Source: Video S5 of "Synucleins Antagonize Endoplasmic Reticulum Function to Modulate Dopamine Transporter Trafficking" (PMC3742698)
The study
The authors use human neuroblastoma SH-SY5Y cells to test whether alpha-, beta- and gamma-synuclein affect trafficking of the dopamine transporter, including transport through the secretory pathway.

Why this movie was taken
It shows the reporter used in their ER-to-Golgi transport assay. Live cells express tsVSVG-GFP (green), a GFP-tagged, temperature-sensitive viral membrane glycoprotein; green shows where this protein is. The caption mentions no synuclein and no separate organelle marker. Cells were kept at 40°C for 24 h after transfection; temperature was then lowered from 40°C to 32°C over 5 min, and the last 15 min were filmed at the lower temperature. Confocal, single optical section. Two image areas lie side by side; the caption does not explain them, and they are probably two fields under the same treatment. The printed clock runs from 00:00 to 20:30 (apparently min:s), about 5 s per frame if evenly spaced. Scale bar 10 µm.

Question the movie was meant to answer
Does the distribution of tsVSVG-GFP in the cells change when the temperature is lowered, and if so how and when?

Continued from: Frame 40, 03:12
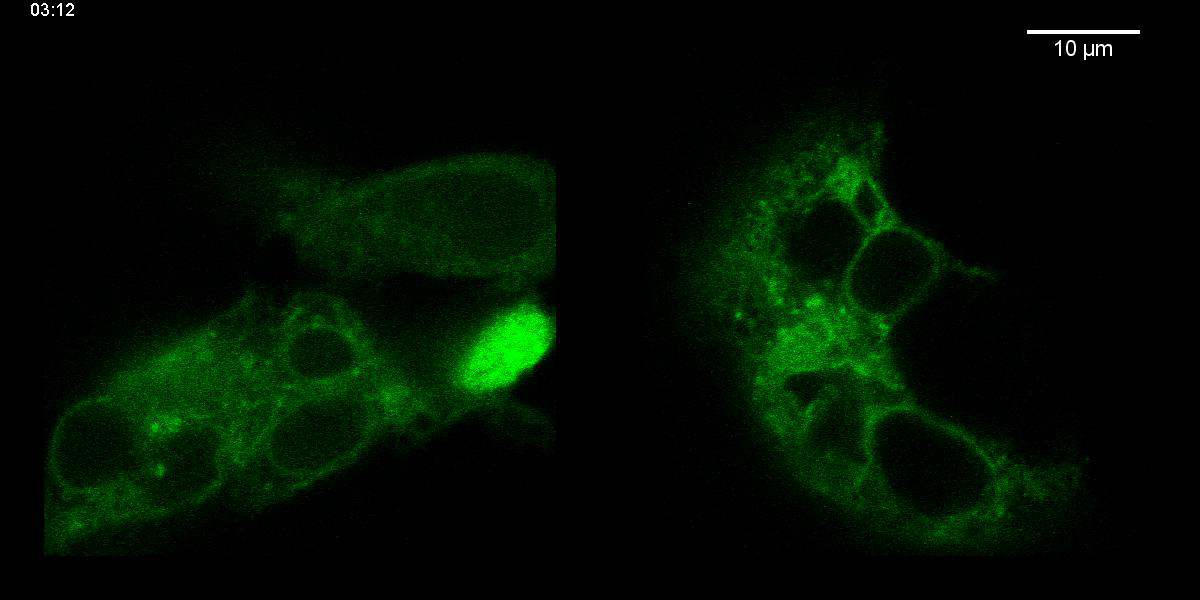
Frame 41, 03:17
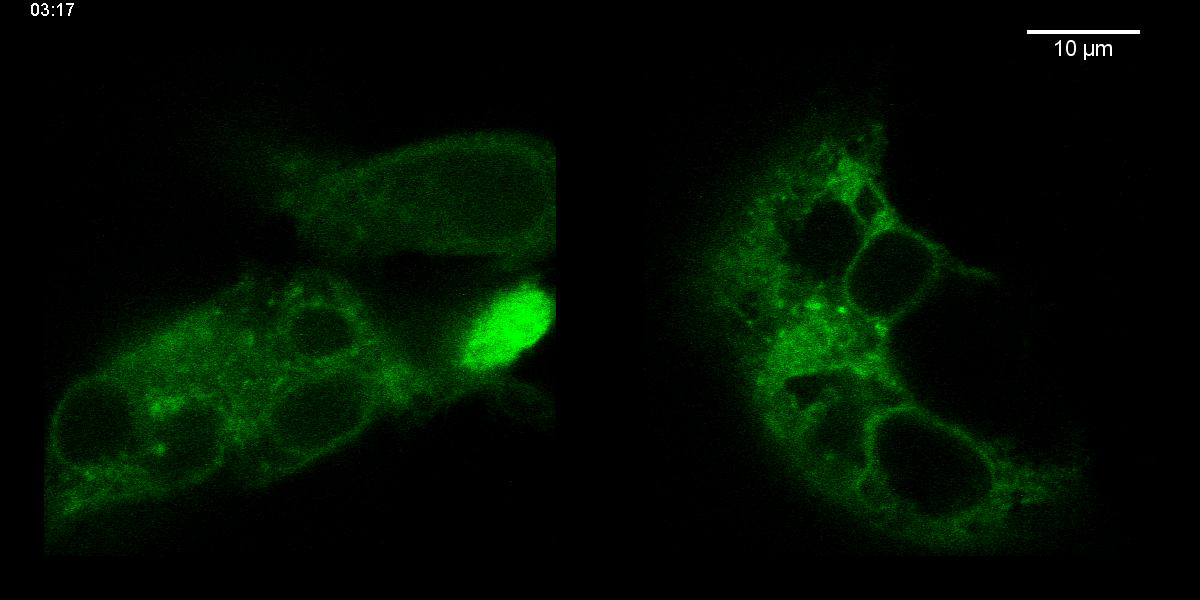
The cells still hold most tsVSVG-GFP in the ER at 3:17, since the mesh and nuclear envelopes keep their label and no Golgi ribbon has assembled. In the large group, one bright spot between the compartments has kept its place for about 25 seconds while a few others come and go around it, and none is brighter than the spots seen half a minute ago. A lasting spot could be cargo at an exit site or ER-Golgi intermediate, or a dense piece of ER, but there is no sign yet that spots are gaining cargo.

In the other field, all the cells move together by about 2 µm, a stage or sample shift rather than migration. The large group stays put, supporting two separately recorded fields. The juxtanuclear spots between the two leftmost nuclei travel with their cell and keep their arrangement, so they are stable cellular structures, possibly early Golgi or intermediates, though they don't visibly gain cargo here.

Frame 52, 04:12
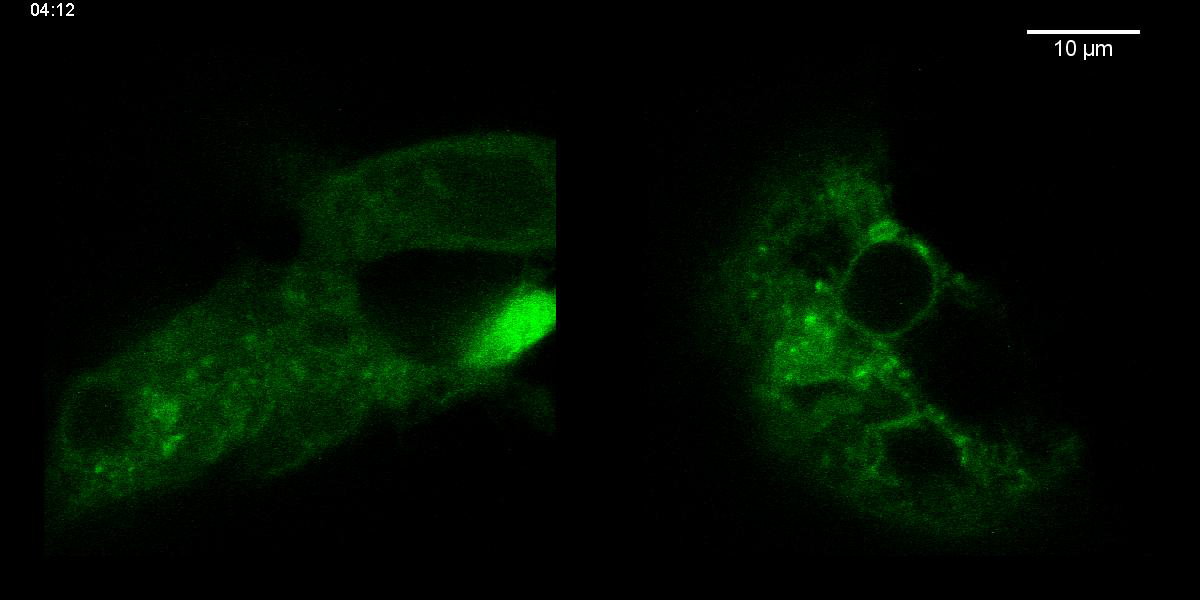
The large group may be starting to export tsVSVG-GFP from the ER. Between about 3:30 and 4:12, bright spots between its compartments persist and gain slightly in contrast while the surrounding haze dims, and smaller ones appear through the outer cytoplasm. Refolded cargo concentrating at COPII exit sites and ER-Golgi intermediates would do this, but the spots only regain about the contrast they had at 2:18, before this decline, so it is a weak sign.

The other field does not yet support it. The patches beside the leftmost nucleus form a broader cluster and some spots scatter nearby, but the cells as a whole are no more punctate than at 3:17.

The slice is still moving: the large lower compartment shrinks, and most lower nuclei in the other field disappear as the upper cell's envelope and inner strand return. Some spots may therefore be newly exposed. The upper cell, now cut through its nucleus, shows only diffuse label. Most cargo remains behind, since the mesh and the round compartment's rim stay labelled, and no compact Golgi ribbon is clear.

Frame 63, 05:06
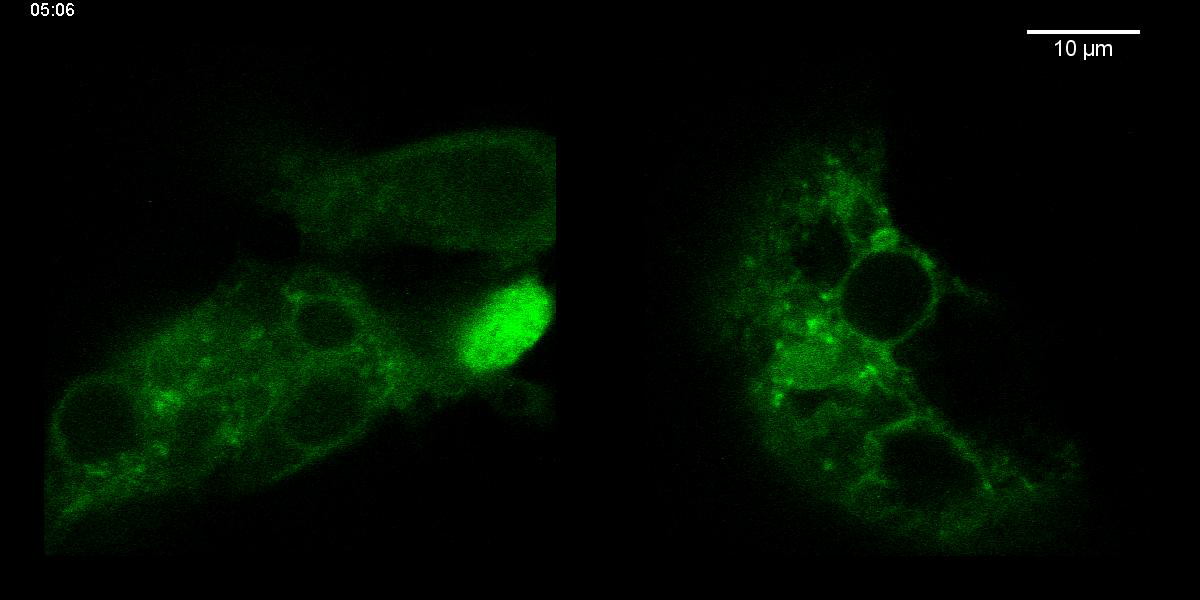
The cells still seem to be in early export: tsVSVG-GFP stays concentrated in puncta while much of it remains in the ER. The focal plane makes an excursion here. The leftmost nucleus nearly disappears by about 4:36 and returns with a crisp envelope by 5:06, when two more nuclei emerge and the upper cell fades and loses its inner strand. That combination matches 3:12, so the plane has probably come back to a similar depth.

The puncta survive this better than earlier candidates did. Beside the leftmost nucleus, the cluster persists but breaks up and regroups into a few compact spots. In the large group, bright spots between the compartments remain and small ones dot the outer cytoplasm near its upper end. Cargo-loaded exit sites or ER-Golgi intermediates fit, but without a marker dense ER isn't excluded.

The envelopes are still clearly labelled, and no Golgi ribbon has assembled, so the main wave has probably not yet reached the Golgi.

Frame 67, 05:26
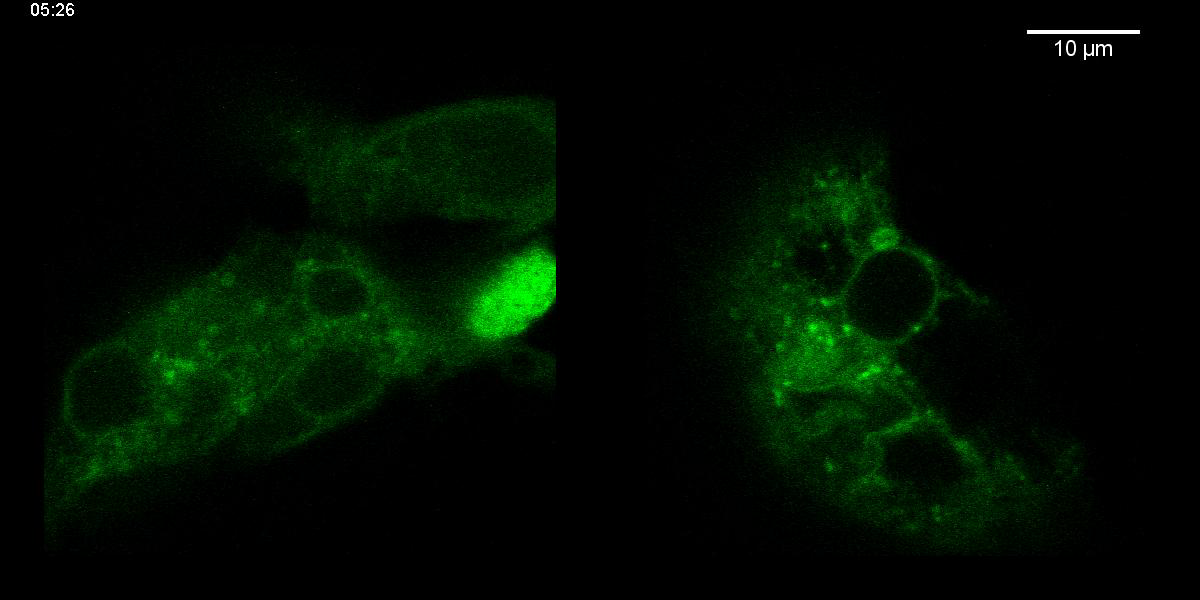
The cells remain in early export, with tsVSVG-GFP in puncta but much of it still in the ER. In the large group, the bright spots between the compartments hold roughly their places and brightness for these 20 seconds, while small discrete spots dot the outer cytoplasm, including below the lower compartment. That persistence fits cargo-loaded exit sites or ER-Golgi intermediates, but no flow of spots toward a common centre is evident.

In the other field, all cells move together by about 2.5 µm, mostly in two steps, again sample drift rather than migration. The cluster beside the leftmost nucleus travels with its cell and stays compact without clearly brightening, so an early Golgi is possible but not visibly filling.

The lower compartment of the large group shrinks and a spot appears inside the dark compartment near its upper end, probably because the slice is shifting slightly. Nuclear envelopes keep their label, so the ER is far from emptied.

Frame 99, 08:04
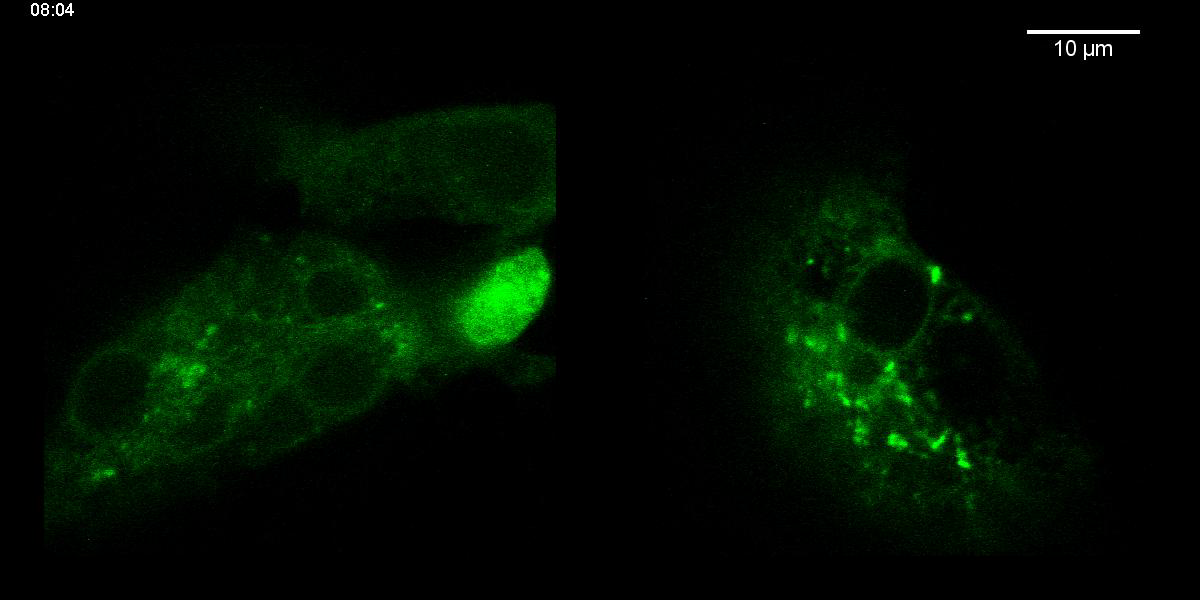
The cells are now clearly moving tsVSVG-GFP out of the diffuse ER pool and into compact carriers, with the large group leading. Its small spots coarsen gradually from about 6:20. By 7:39–8:04 they have become bright, often elongated bodies about a micrometre across, strung from beside the round compartment toward the lower one. Meanwhile the haze between them thins and the round compartment's rim dims. This is what refolded cargo would do as it leaves through exit sites and accumulates in ER-Golgi intermediates, or in Golgi elements that remain dispersed.

The round compartment keeps nearly the same profile while a spot on its outer flank grows from faint to intense, so focus alone doesn't explain the gain. The lower compartment does disappear, so some bodies there are probably newly exposed.

In the other field, the cluster beside the leftmost nucleus gains a little contrast as the envelopes fade, so export is less advanced there. The upper cell stays mostly diffuse, but since about 6:40 the slice has moved and a dark hollow has opened in its profile beside the nucleus, so bodies in that part could be missed. No single compact Golgi has formed.

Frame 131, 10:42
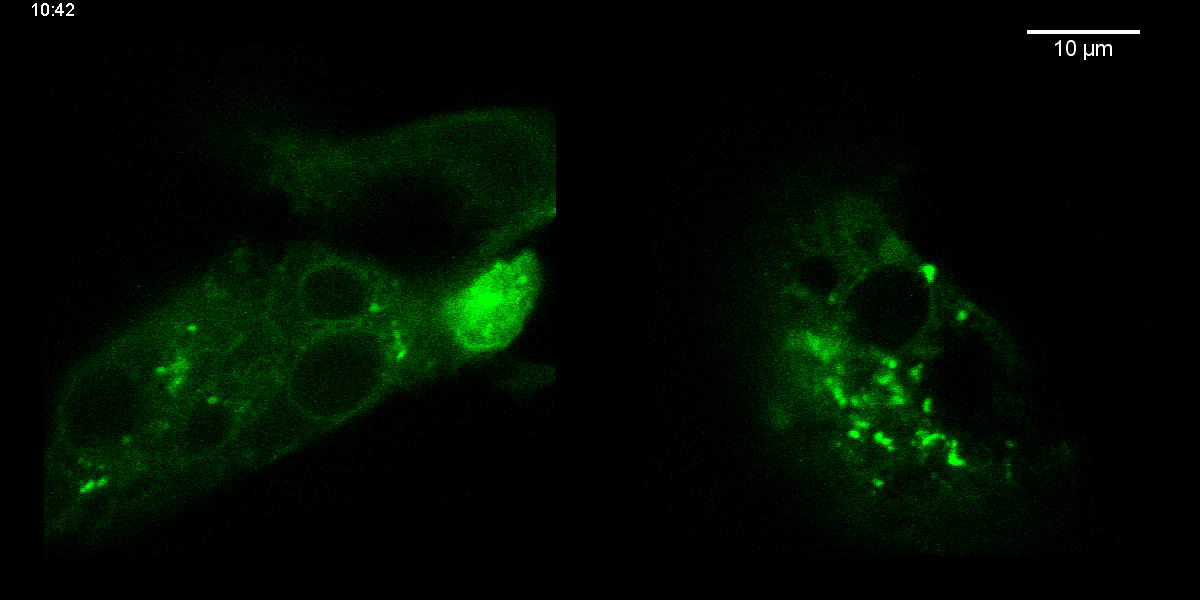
The neighbouring cells in the other field are now catching up with the large group, concentrating tsVSVG-GFP into compact juxtanuclear structures. Between two nuclei and the saturated edge cell, a hazy patch resolves gradually from about 8:58 into discrete spots and, by 10:42, a short chain. The cluster beside the leftmost nucleus tightens similarly, and a short row of bright bodies sharpens below it. Separate clusters beside different nuclei fit each cell loading its own ER-Golgi intermediates or early Golgi, though a changing slice may add to the sharpening. The edge cell also becomes mottled, but near-saturation makes that hard to interpret.

In the large group, the bright bodies persist and rearrange locally without merging into one ribbon, so cargo probably sits in dispersed Golgi elements or intermediates. The body on the round compartment's flank dims around 9:00 and recovers, probably with focus.

Nuclear envelopes in the other field become crisp again, so their fading at 8:04 was probably focal, not ER emptying. The upper cell shows no clear puncta, but the slice still cuts it with a large hollow beside its nucleus, so this says little about its export.

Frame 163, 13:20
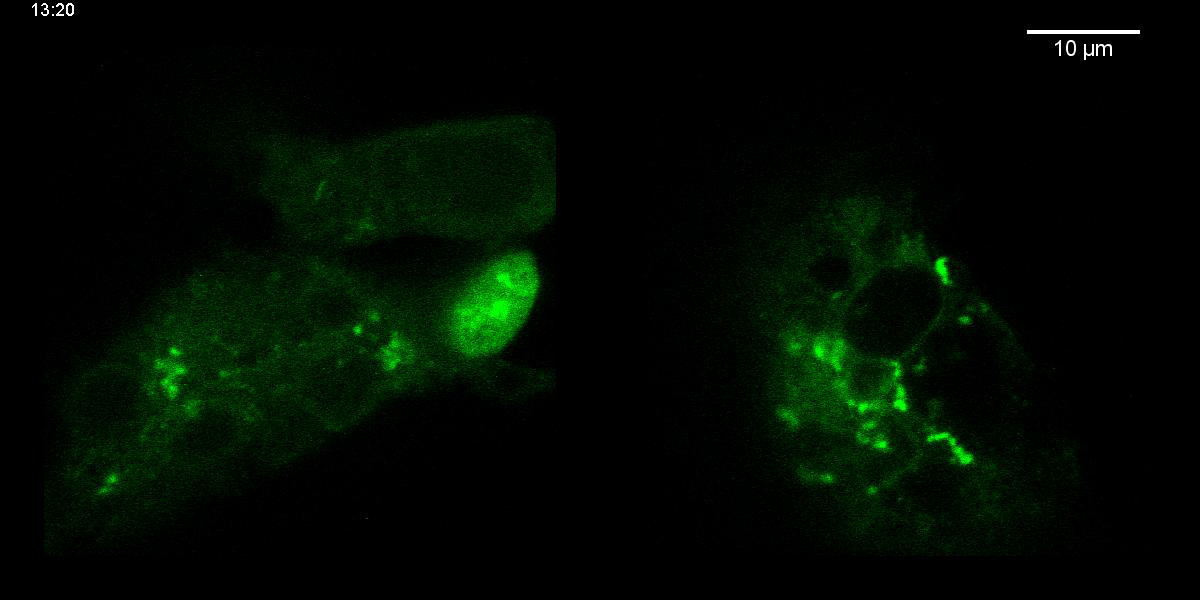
The large group is probably loading tsVSVG-GFP into Golgi-like elements, because its bodies now include longer, continuous structures. Two bodies above the lower compartment, already almost touching at 10:42, form a bent ribbon 5–6 µm long by 11:41 that lasts to 13:20, and the body on the round compartment's flank lengthens along the rim. Cargo filling Golgi stacks, or elements joining, would do this. A focal change at about 12:01, when the lower compartment's labelled rim returns, comes after the ribbon has formed, so that step alone did not create it.

In the other field, the clusters persist and the chain near the edge cell broadens, while mesh and envelopes fade between about 12:20 and 13:20. The slice is moving there, so this is at least partly focal, though ER depletion or bleaching could add to it. The edge cell's label gathers into a few bright bodies. As the upper cell's hollow closes and its nucleus comes into view, it shows a short rod from about 12:16, clear by 12:50, with spots near its lower margin. These are its first visible cargo bodies, but they may have formed earlier, outside the slice. Clear envelopes in the large group show that export remains incomplete.

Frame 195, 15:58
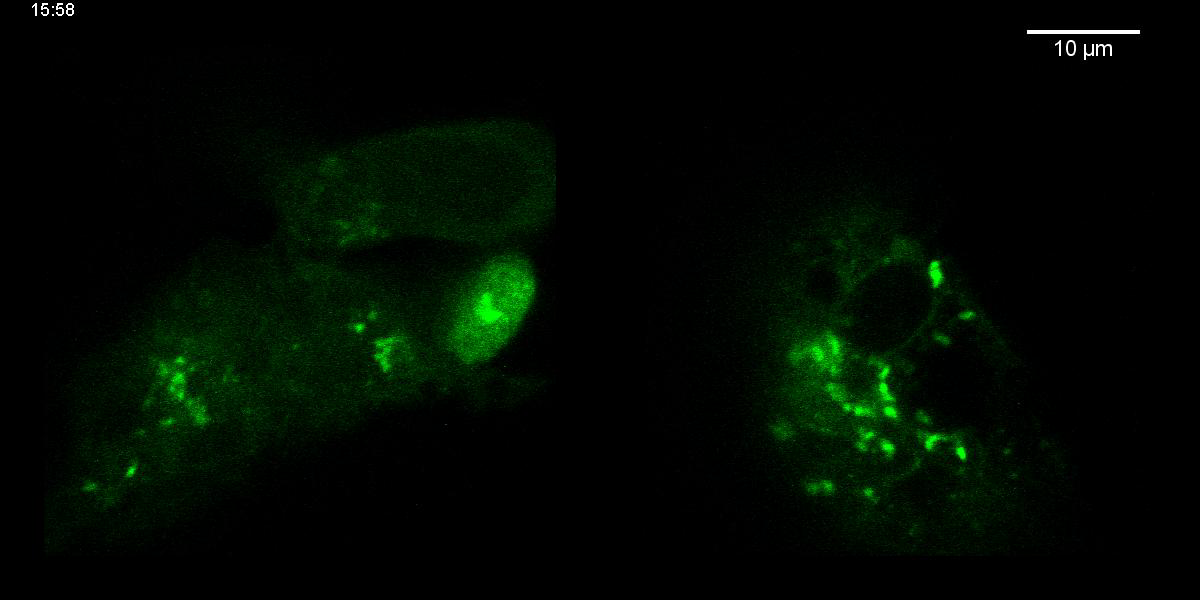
The cells keep most of their visible concentrated tsVSVG-GFP in Golgi-like elements, which are remodelling more than they are brightening. In the large group, the bent ribbon stays whole until 13:45, appears as separate pieces by 14:14, then becomes a compact arch from 14:39 onward. Golgi elements may be separating and reconnecting, or a tilted ribbon may be passing through the slice, so my 13:20 suggestion of lasting joining is weakened. The body on the round compartment's flank barely changes, while neighbouring bodies stay in a beaded chain.

In the other field, the cluster beside the leftmost nucleus extends into a looser network from about 14:14, probably as more cargo-bearing Golgi comes into view or fills. The upper cell's rod fades and reappears, while spots near its lower margin persist and become a patchy cluster. Its nuclear strand is back in the slice, much as at 4:12, when this region held only diffuse label. Cargo has therefore concentrated there since, although its arrival time was not sampled.

Nuclear outlines disappear around 14:14, probably from focus, yet the large group's round envelope remains faintly labelled. No cell shows a clear new plasma-membrane rim, so surface delivery isn't evident.

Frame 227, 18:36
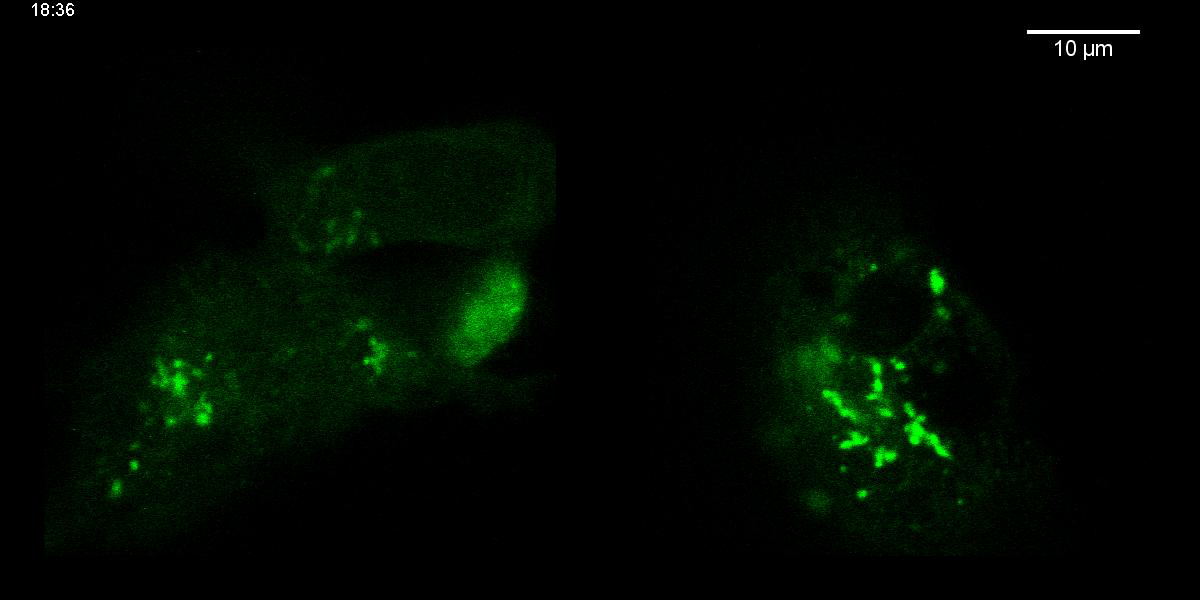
The large group is concentrating more of its tsVSVG-GFP into Golgi-like elements: between 15:58 and 18:36 the share of its signal lying in bright bodies rises from about 12% to 18% as the haze between them dims. Continued export from the ER into the Golgi would do this, with unequal bleaching or focus perhaps contributing. The elements also become more continuous. The compact arch connects with its outer neighbour by about 16:13 and thickens into a slanting bar 6–7 µm long that persists to 18:36, and nearby beads become short rods. Because this arrangement holds for about two minutes, it is firmer evidence of joining than the 13:20 ribbon, though the plane still shifts: the lower envelope arc and the hazy patch on one side both blur. A smaller body travels over 2 µm and ends about 1 µm closer to the one on the round compartment's flank.

In the other field, the upper cell's patchy cluster sharpens into separate spots and curved rods, mainly after 17:42, as cargo in its Golgi or intermediates would. The edge cell loses its bright inner body to an even haze, probably through defocus rather than cargo returning to the ER. No cell shows convincing surface delivery.

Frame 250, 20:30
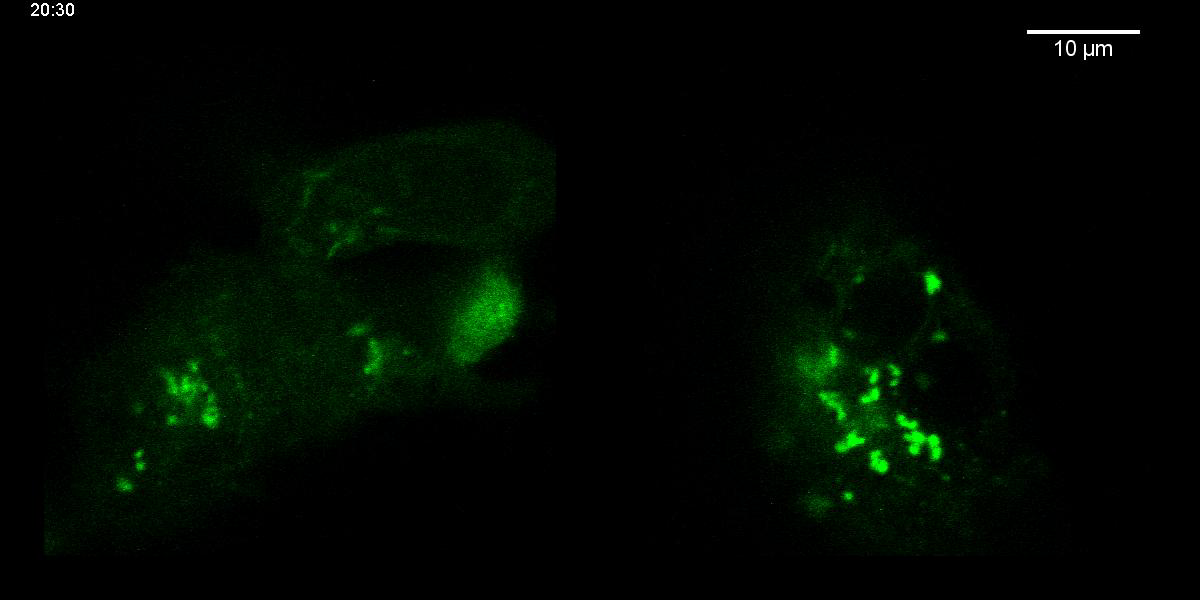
The large group keeps tsVSVG-GFP in Golgi-like elements, which become shorter and stouter, and the share of its signal in them levels off after about 18:36. The slanting bar bends from about 19:16 into a compact, branched cluster about 5.5 µm long, yet its parts still touch at 20:30, so the 18:36 joining persists within this slice. The elements may be folding or swelling with cargo, or tilting through the plane. The small body that had approached the one on the round compartment's flank is not seen close to it at the end. The slice does still shift, since a central spot blurs to haze while a short rod emerges in the hazy patch from 19:51.

The upper cell keeps its spots and a thin curved strand several micrometres long, already present at 18:36, and gains a short strand beside its nucleus after about 20:10. These could be Golgi ribbon edges or tubular carriers. The clusters beside the lower nuclei persist.

Overall, cooling was followed by redistribution from ER mesh to juxtanuclear bodies: weakly suggested from about 3:30 in the large group, gradual from about 6:20 and clear by 8:04, and first seen in the upper cell from about 12:16. Faint envelopes show that some cargo remains in the ER, and no clear plasma-membrane rim has appeared by the end.

